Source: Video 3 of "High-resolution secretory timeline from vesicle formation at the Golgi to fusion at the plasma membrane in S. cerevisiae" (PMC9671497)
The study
The authors tag secretory proteins in living budding yeast at their own genes and use fast spinning-disk confocal imaging to time what happens to secretory vesicles between the Golgi and the plasma membrane.

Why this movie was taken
It belongs to the part on vesicle behaviour at the plasma membrane, where earlier, slower imaging had given 15-18 s between vesicle arrival and fusion. The marker is most likely GFP-Sec4, the Rab protein on secretory vesicles; the caption does not name it or the genotype. The authors call a vesicle tethered when it comes to a full stop, and take loss of its signal there as fusion. It is a single-panel maximum intensity projection, shown in inverted grey (darker means more signal), and follows a photobleaching event; the bleached region is not stated. The green circle marks the region where intensity was measured. Scale bar 5 µm. No clock is printed; playback is about 3 times capture speed.

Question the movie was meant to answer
How does the vesicle signal at the circled location change over time, compared with the rest of the cell?

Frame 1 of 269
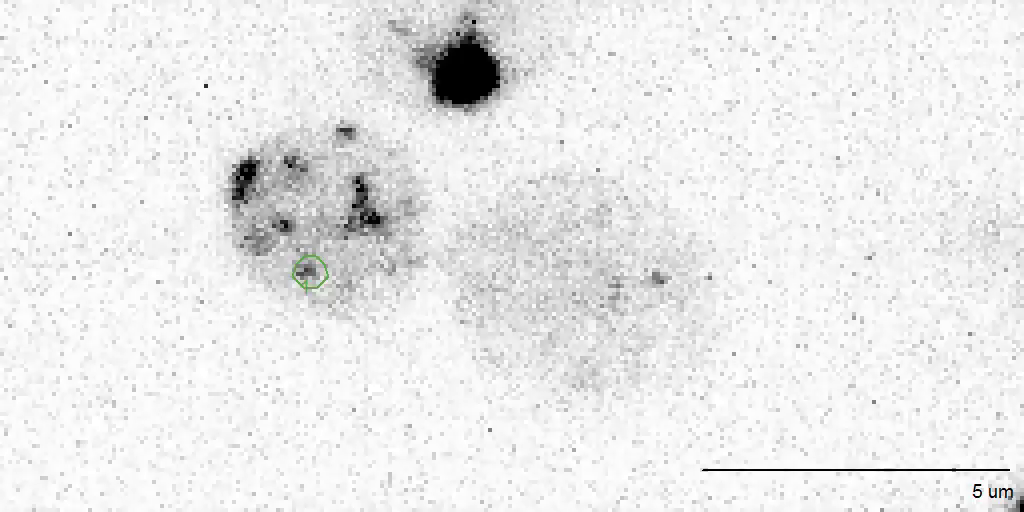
Budding yeast grow by delivering membrane and wall-building enzymes to the bud. Known work gives the route: vesicles leave the late Golgi carrying the Rab Sec4, the myosin-V Myo2 hauls them along actin cables into the bud, the exocyst tethers them to the plasma membrane, and SNAREs fuse them. Sec4-GTP recruits the exocyst and leaves the membrane around fusion, so loss of a stationary GFP-Sec4 spot, if that is the marker, can time the event.

The pair here looks like a large bud, about 3 µm across, beside its mother, and the polarity of secretion is plain: the bud holds several discrete spots and clusters over a clear haze, while the mother shows mostly faint diffuse signal and one or two weak spots. The densest bud patch lies at the edge away from the mother, probably vesicles gathered at the cortex. The neighbouring body is saturated, probably a small bud of another cell packed with vesicles; small buds usually concentrate secretion more tightly than large ones, so its brightness need not mean that this pair has been bleached.

The circled spot is faint and near the bud's edge, compatible with one vesicle at the membrane. One projected frame cannot show whether it is tethered; the test is whether it stays still, then disappears while other spots persist.

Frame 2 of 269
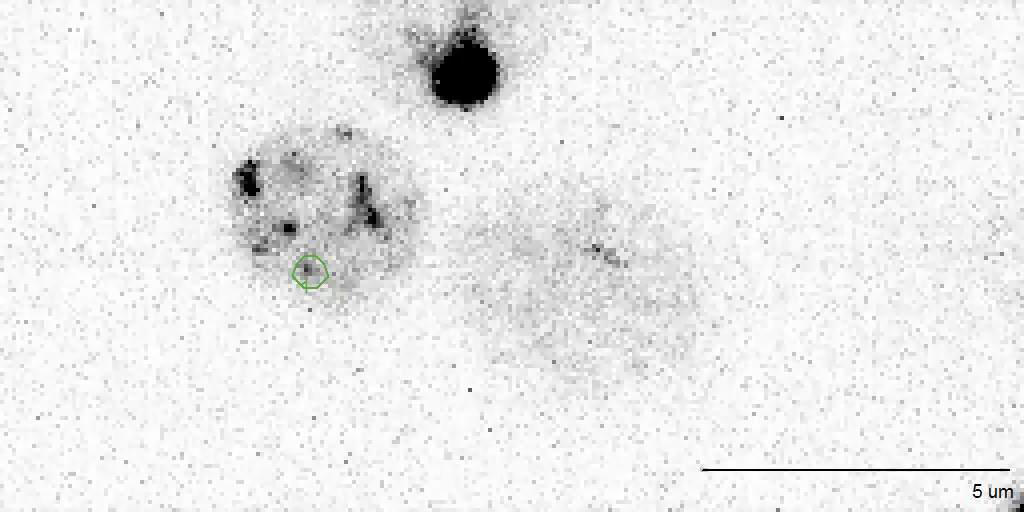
The bud's vesicle pools mostly hold their places over this single frame, while something in the mother appears to move. The weak spot in the mother is gone from its former position. A short streak now lies roughly 1 µm closer to the bud, aligned with the line joining the two positions. That fits one vesicle carried along an actin cable by Myo2 and caught at successive points as the planes of the stack were collected. Two frames cannot prove it is the same vesicle, since one could have left the imaged volume as another entered.

In the bud, the dense cortical patch, the elongated central cluster and the spot between them and the circle all persist with only slight changes of shape, as expected if these vesicles are held or moving only locally. The circled spot also remains, faint and shifted by no more than a pixel or two. It is so far compatible with tethering, with no sign of fusion.

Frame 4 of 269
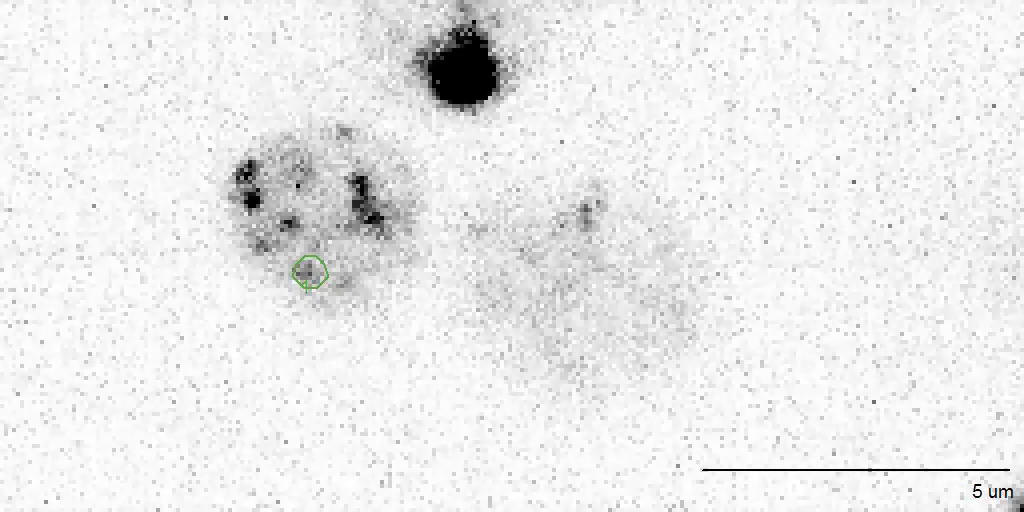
The bud's vesicle pools rearrange locally without dispersing. The dense cortical patch now resolves into two spots about 0.5 µm apart, so it probably holds at least two vesicles or small groups, one of which shifted along the cortex. The central cluster has also changed shape. Both suggest vesicles jostling within a confined area, on short actin tracks or by constrained diffusion, rather than all being locked to the membrane.

In the mother, the streak is gone and a fuzzy spot lies about 0.6 µm away, mostly sideways to the direction of the bud. If this is the same vesicle, it did not continue straight budward, which weakens my earlier reading of a Myo2 run; it may have switched cables, drifted, or been replaced by another vesicle.

The circled spot stays nearly in place but looks weaker and more diffuse. The untethered-looking spot nearby faded too, and image noise is comparable, so fusion cannot be called. Frame 3 repeats frame 2, leaving only one new time point here.

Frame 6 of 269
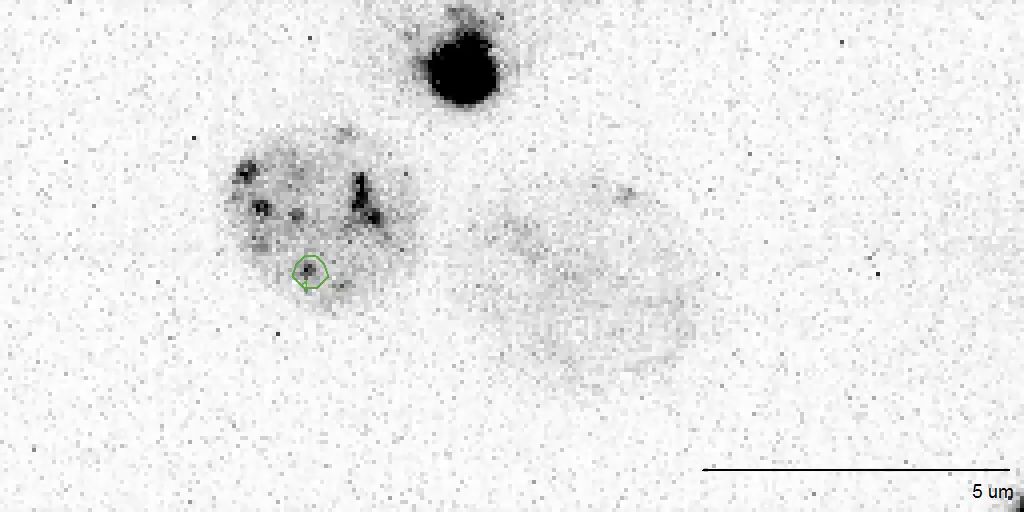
The circled vesicle has probably not fused. Its signal is again a compact spot, darker than in frame 4 and within about a pixel of its old place, so the earlier fading was most likely noise or slight movement in depth rather than Sec4 leaving the membrane. A second vesicle arriving could also raise the signal, but one rebound of this size cannot show that.

Its steadiness contrasts with its neighbours. The lower of the two cortical spots shifted about 0.2 µm inward from the bud edge, and the spot between it and the circle moved by a similar amount, which suggests that these vesicles are not firmly tethered. The upper cortical spot and the central cluster stayed largely in place, so position alone does not single out the circled vesicle as tethered.

In the mother, the fuzzy spot is gone and a weak one lies about 0.7 µm farther from the bud. If it is the same vesicle, it moved away from the bud, which further weakens the idea of a Myo2 run.

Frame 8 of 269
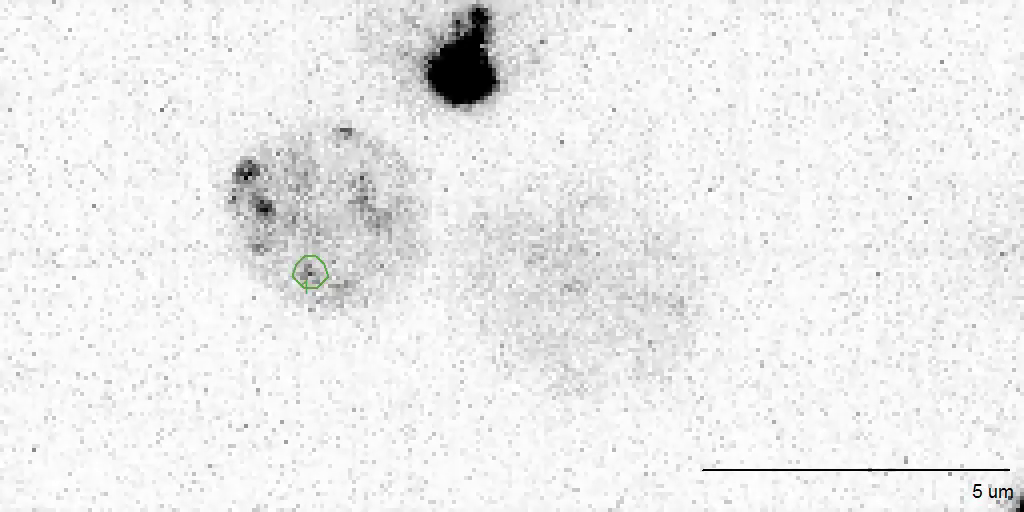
The whole bud has begun to lose fluorescence while its mother has not, so photobleaching of the bud probably started while this stack was being collected. The bud's haze drops by about a fifth in a single time point, and the mother's haze is unchanged. The central vesicle cluster loses its compact signal and leaves a faint trace of its former shape, which fits bleached vesicles still in place better than vesicles that dispersed or all fused at once. Both cortical spots lose little, perhaps because their planes were collected before the light reached them, though the vesicles nearer the centre could also have moved in depth. The small spot between the lower cortical spot and the circle has gone too, and cannot be read as fusion.

The circled vesicle is weaker again, yet still centred within about a pixel. Since the rest of the bud dims with it, this drop says nothing about fusion.

Beside the saturated small bud, a compact spot now stands out about 0.9 µm from its centre, where signal had been fuzzier, perhaps vesicles gathering on their way into it. Frame 7 repeats frame 6, so this is one new time point.

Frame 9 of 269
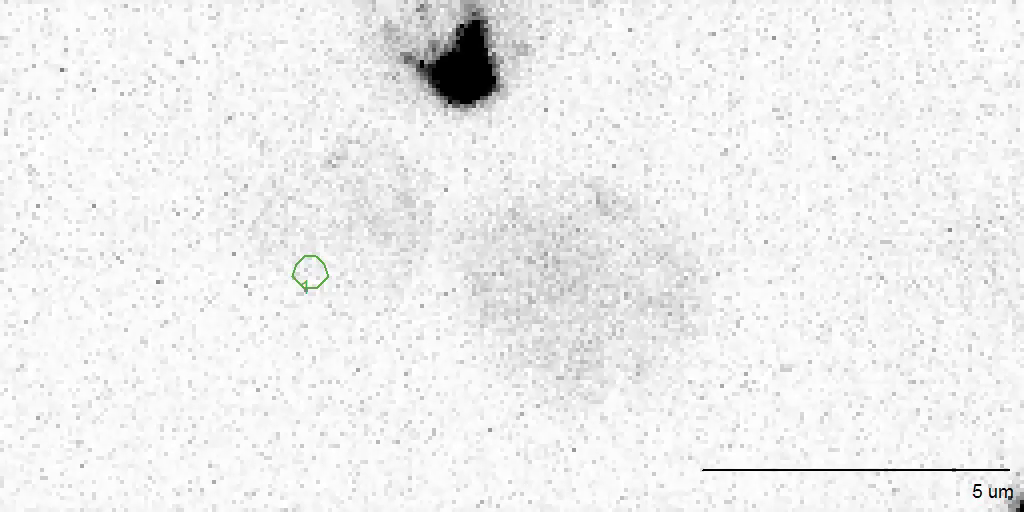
The bud's vesicles have almost certainly been photobleached rather than fused. Between these frames both cortical spots, the circled spot and most of the diffuse signal vanish together, while the mother keeps its haze and the neighbouring bud stays saturated. Mass fusion would not also erase the diffuse pool, and a focus change would not spare the mother. The bleach probably began during the previous stack, when the bud's haze had already dropped. The vesicles are probably still there, carrying bleached GFP.

The circled spot seen until now was therefore lost to bleaching, and is probably not the vesicle to be timed.

The faint signal left in the bud is strongest on the side facing the mother. That could be incomplete bleaching there, or unbleached soluble Sec4 already diffusing through the neck. From here, any distinct spot in the bud is most likely a vesicle newly delivered from the mother, or one that has picked up unbleached Sec4, so its arrival, stop and loss can be timed against an emptied background.

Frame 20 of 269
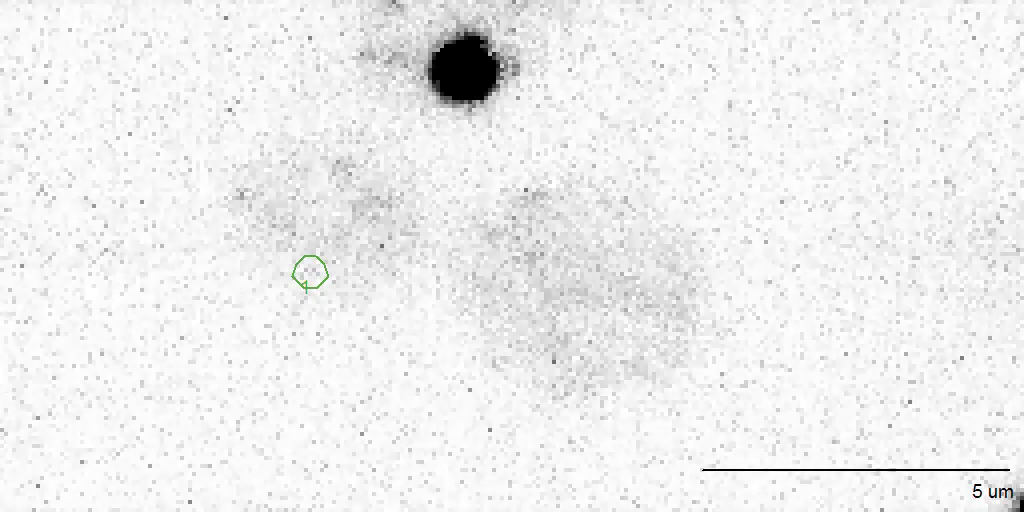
The bleached bud is slowly refilling with diffuse Sec4 (if that is the marker), but no vesicle has yet stopped at the circled site. Its haze is slightly stronger and now reaches the edge away from the mother, where a weak patch recurs. This favours unbleached soluble Sec4 spreading through the neck over incomplete bleaching alone. In other work GDI carries Sec4 through the cytosol, so the patch could be bleached vesicles reloading with fluorescent Sec4 or new arrivals; it is too faint to decide. A compact spot stands out in the bud's mother-facing half at frame 13, shifts about 0.5 µm inward and weakens by 18. It may be a first delivered vesicle, although it ends where the central cluster lay before the bleach, so reloading there is also possible.

In the mother, a compact spot appears near the side facing the bud, moves about 0.4 µm away from it, and is gone by this frame. It is probably a vesicle or Golgi element that left the imaged volume, since nothing shows it entering the bud.

In the neighbouring bud, the projection of dense signal shortens step by step until the mass is round. Vesicles there probably moved into the main cluster, though saturation hides their final position, and fusion or movement in depth could contribute.

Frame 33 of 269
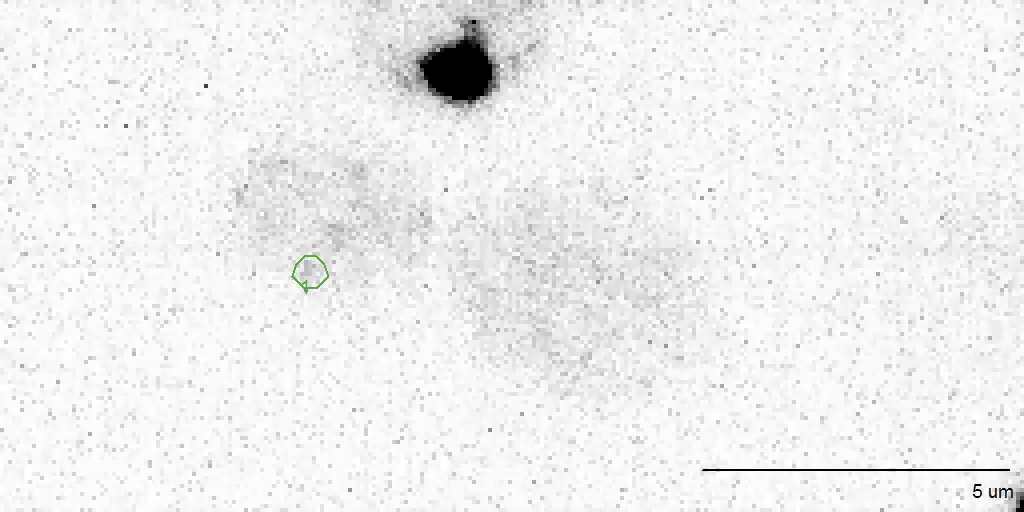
Signal has returned to a compact patch at the circled site, giving the first candidate for timing since the bleach. The site stays nearly empty through frame 27, shows a trace at frame 29, then holds a faint patch at frames 31 and 33 that stands clear of the surrounding haze. A weak spot about 0.5 µm away along the bud edge at frame 27 is gone by frame 29, so a vesicle may have slid along the cortex before stopping, though the link is a guess. The patch lies within about 0.1 µm of the spot that was there before the bleach, and it builds up over several time points, so a bleached vesicle still held there and regaining fluorescent Sec4 is as likely as a new arrival. A favoured docking site would also explain the match. Tethering needs a longer hold.

About 0.7 µm inward, another faint spot keeps its place from frame 27 to 33. It could be tethered to membrane above or below the focal plane, or part of the central cluster regaining Sec4.

The neighbouring bud's mass extends a projection again by frame 33, so its vesicle pool is still exchanging or rearranging rather than settling into a fixed cluster.

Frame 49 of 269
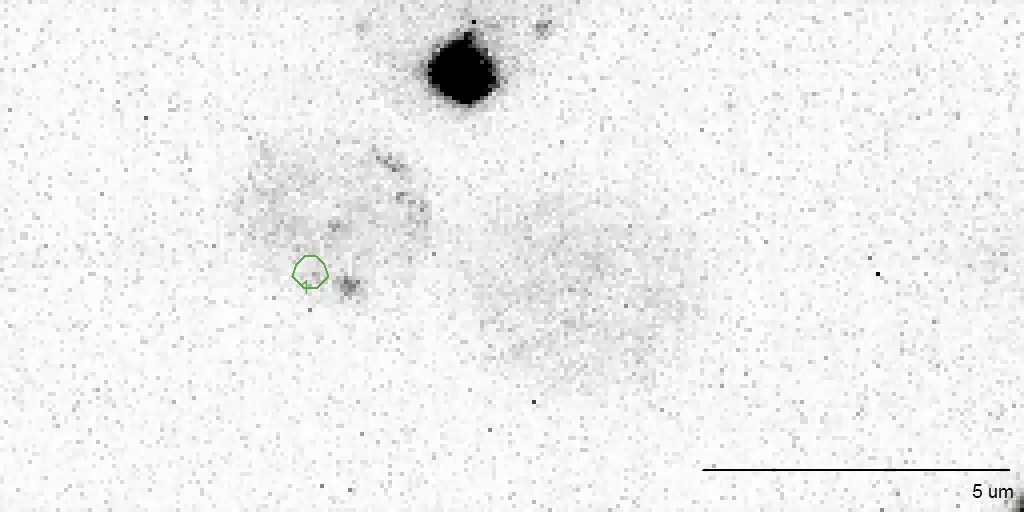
A fluorescent vesicle has probably just been delivered into the bleached bud, visited the circled site and moved on without fusing. A compact spot appears at the bud's mother-facing side by frame 36, darkens by 38, crosses toward the circle in steps of roughly 0.5-0.9 µm per time point, and sits at the edge of the circle nearer the mother at frames 44 and 46. By frame 49 a similar spot lies about 0.7 µm away along the cortex. Entry through the neck was not seen, but the path fits Myo2-driven transport, then a brief capture or pause of about two time points that did not become stable tethering. The circle's signal therefore rose and fell because a vesicle passed, so this drop should not be timed as fusion.

The fainter circled spot was present before the visitor came, and a trace remains, so an earlier vesicle may still be held there. The inner spot also stays put, which favours confinement. New short streaks along the bud's mother-facing side at frame 49 probably mark further moving vesicles.

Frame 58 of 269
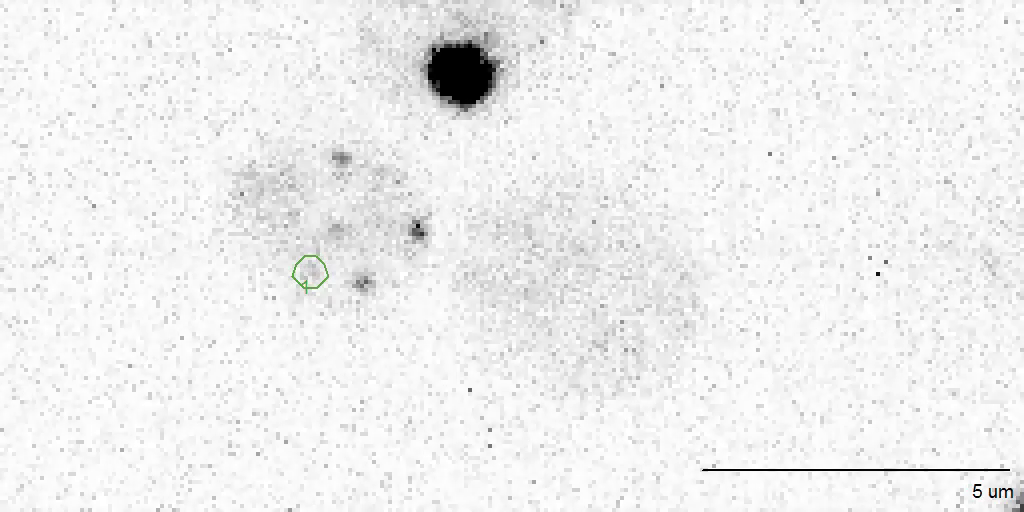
Several newly delivered vesicles are slowing or stopping in the bleached bud, so it now offers more than one candidate tethering event. The streak nearest the neighbouring small bud moves about 0.8 µm along the bud's edge, then becomes a compact spot that barely shifts from frame 55 to 58. The visitor that left the circle also slows, creeping only about 0.2 µm farther away over the whole interval. Both fit a switch from Myo2-driven travel to capture at the membrane, though neither hold is yet long enough to prove tethering.

On the side facing the mother, separate faint streaks give way to one dark spot by frame 57. Vesicles may be gathering there, or one may have slowed enough to be imaged sharply.

The circled vesicle keeps its place through frame 57, supporting the idea that it was separate from the visitor. It is fainter at frame 58, but one dip within its earlier flicker is not fusion.

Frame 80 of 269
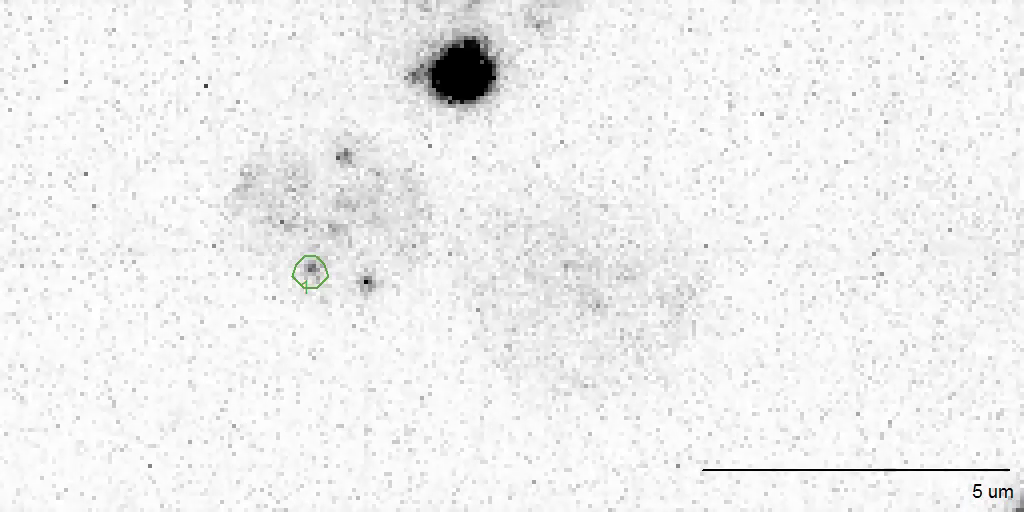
A brighter vesicle has probably arrived at the circled site and stopped, making it the best candidate so far for timed tethering. The site holds only its faint trace through frame 73, then a compact dark spot at 76 that stays within the circle at 80, at about twice the earlier signal. So sharp a rise favours delivery over gradual reloading of a bleached vesicle with Sec4, though the faint earlier vesicle could lie beneath it.

The source could be the mother-facing vesicle, which fades as the circled spot appears about 1.9 µm away, but no crossing was seen and the link is a guess. That vesicle stayed within about 0.15 µm from frame 58 to 71, then stretched and faded near its place by 76. A short tethering ended by fusion, or release and departure, would both fit.

The earlier visitor and the vesicle nearest the small bud shift only about 0.1 µm over the interval, strengthening the case for tethering. In the small bud, a spot separates from the mass at 76 and lies against it again at 80, consistent with vesicles exchanging with that pool.

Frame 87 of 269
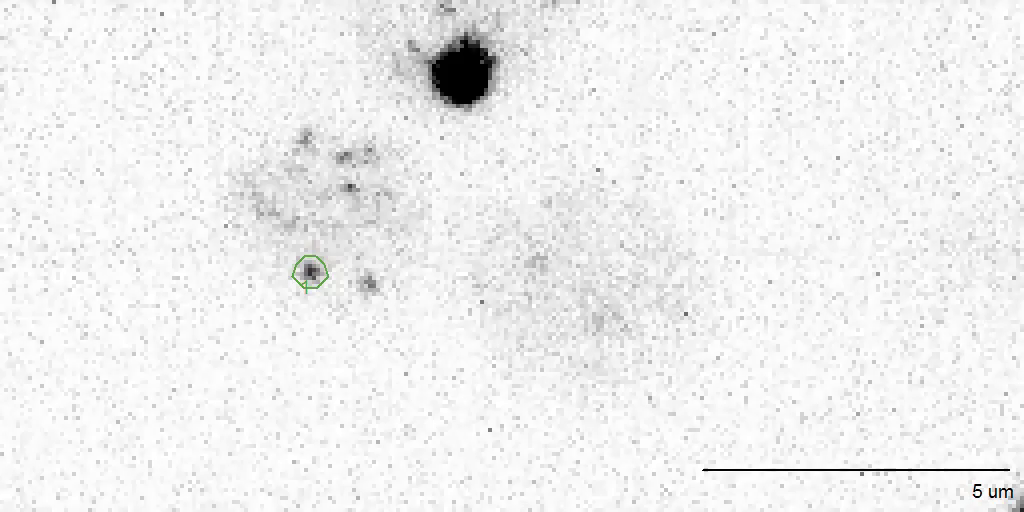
A second vesicle has probably joined the one at the circled site. The signal there stays moderate through frame 82. At frame 83 it darkens and a faint spot sits about 0.4 µm inward; by frame 85 that spot is gone and the circle holds a much darker, compact spot that persists at 87, shifted by under 0.1 µm since frame 80. The neighbouring earlier visitor fades slightly over the same interval, so general brightening is not the cause, though a shift in depth or Sec4 reloading could contribute. The vesicle to be timed may therefore have arrived around frames 83-85, later than my last note proposed.

Delivery continues elsewhere in the bud. One vesicle moves about 0.7 µm along the edge toward the held vesicle nearest the small bud, then slows beside it. A streak on the mother-facing side at frame 85 is replaced at 87 by a spot about 1 µm inward, compatible with Myo2 transport. The held vesicle and the earlier visitor keep their positions, so both remain candidates for tethering, with no fusion seen.

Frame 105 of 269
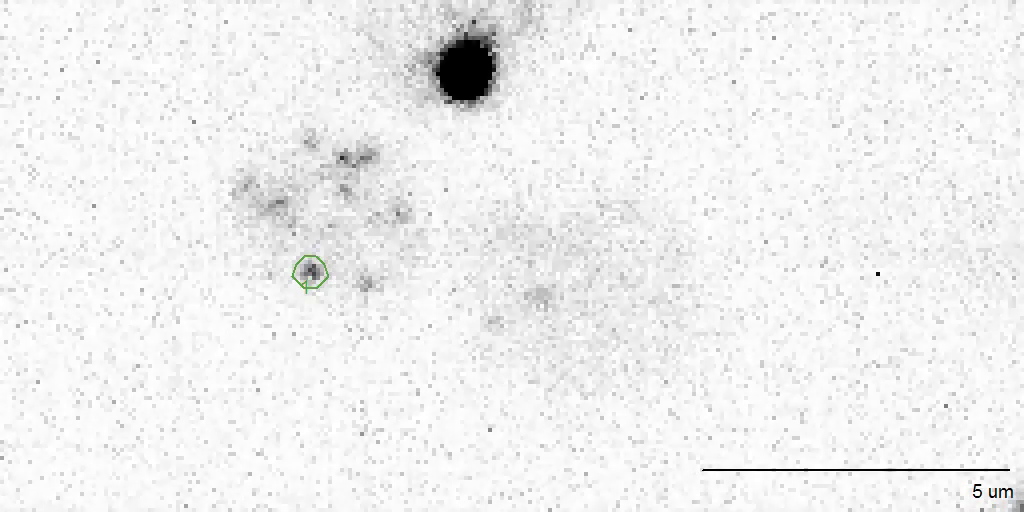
The circled vesicle is holding its place at the bud edge, which is what tethering by the exocyst would look like. Its spot stays within about a pixel throughout, dims around frames 93-96 and is compact and dark again by 105, so that dip was not fusion. If two vesicles share the site, as I suggested, no clear step down shows either one fusing.

The earlier visitor also stays put but flickers more and is weak at 105; it was similarly weak at 93 and recovered, so its loss cannot be called. The pair nearest the small bud remains side by side, extending the newcomer's hold.

Fluorescent Sec4 is meanwhile concentrating into patches toward the edge away from the mother, where the dense cortical patch lay before bleaching. Newly delivered vesicles probably collect there, although bleached vesicles reloading Sec4 could contribute. A faint spot on the mother-facing side at 105 may be another arrival, but its entry was not seen.

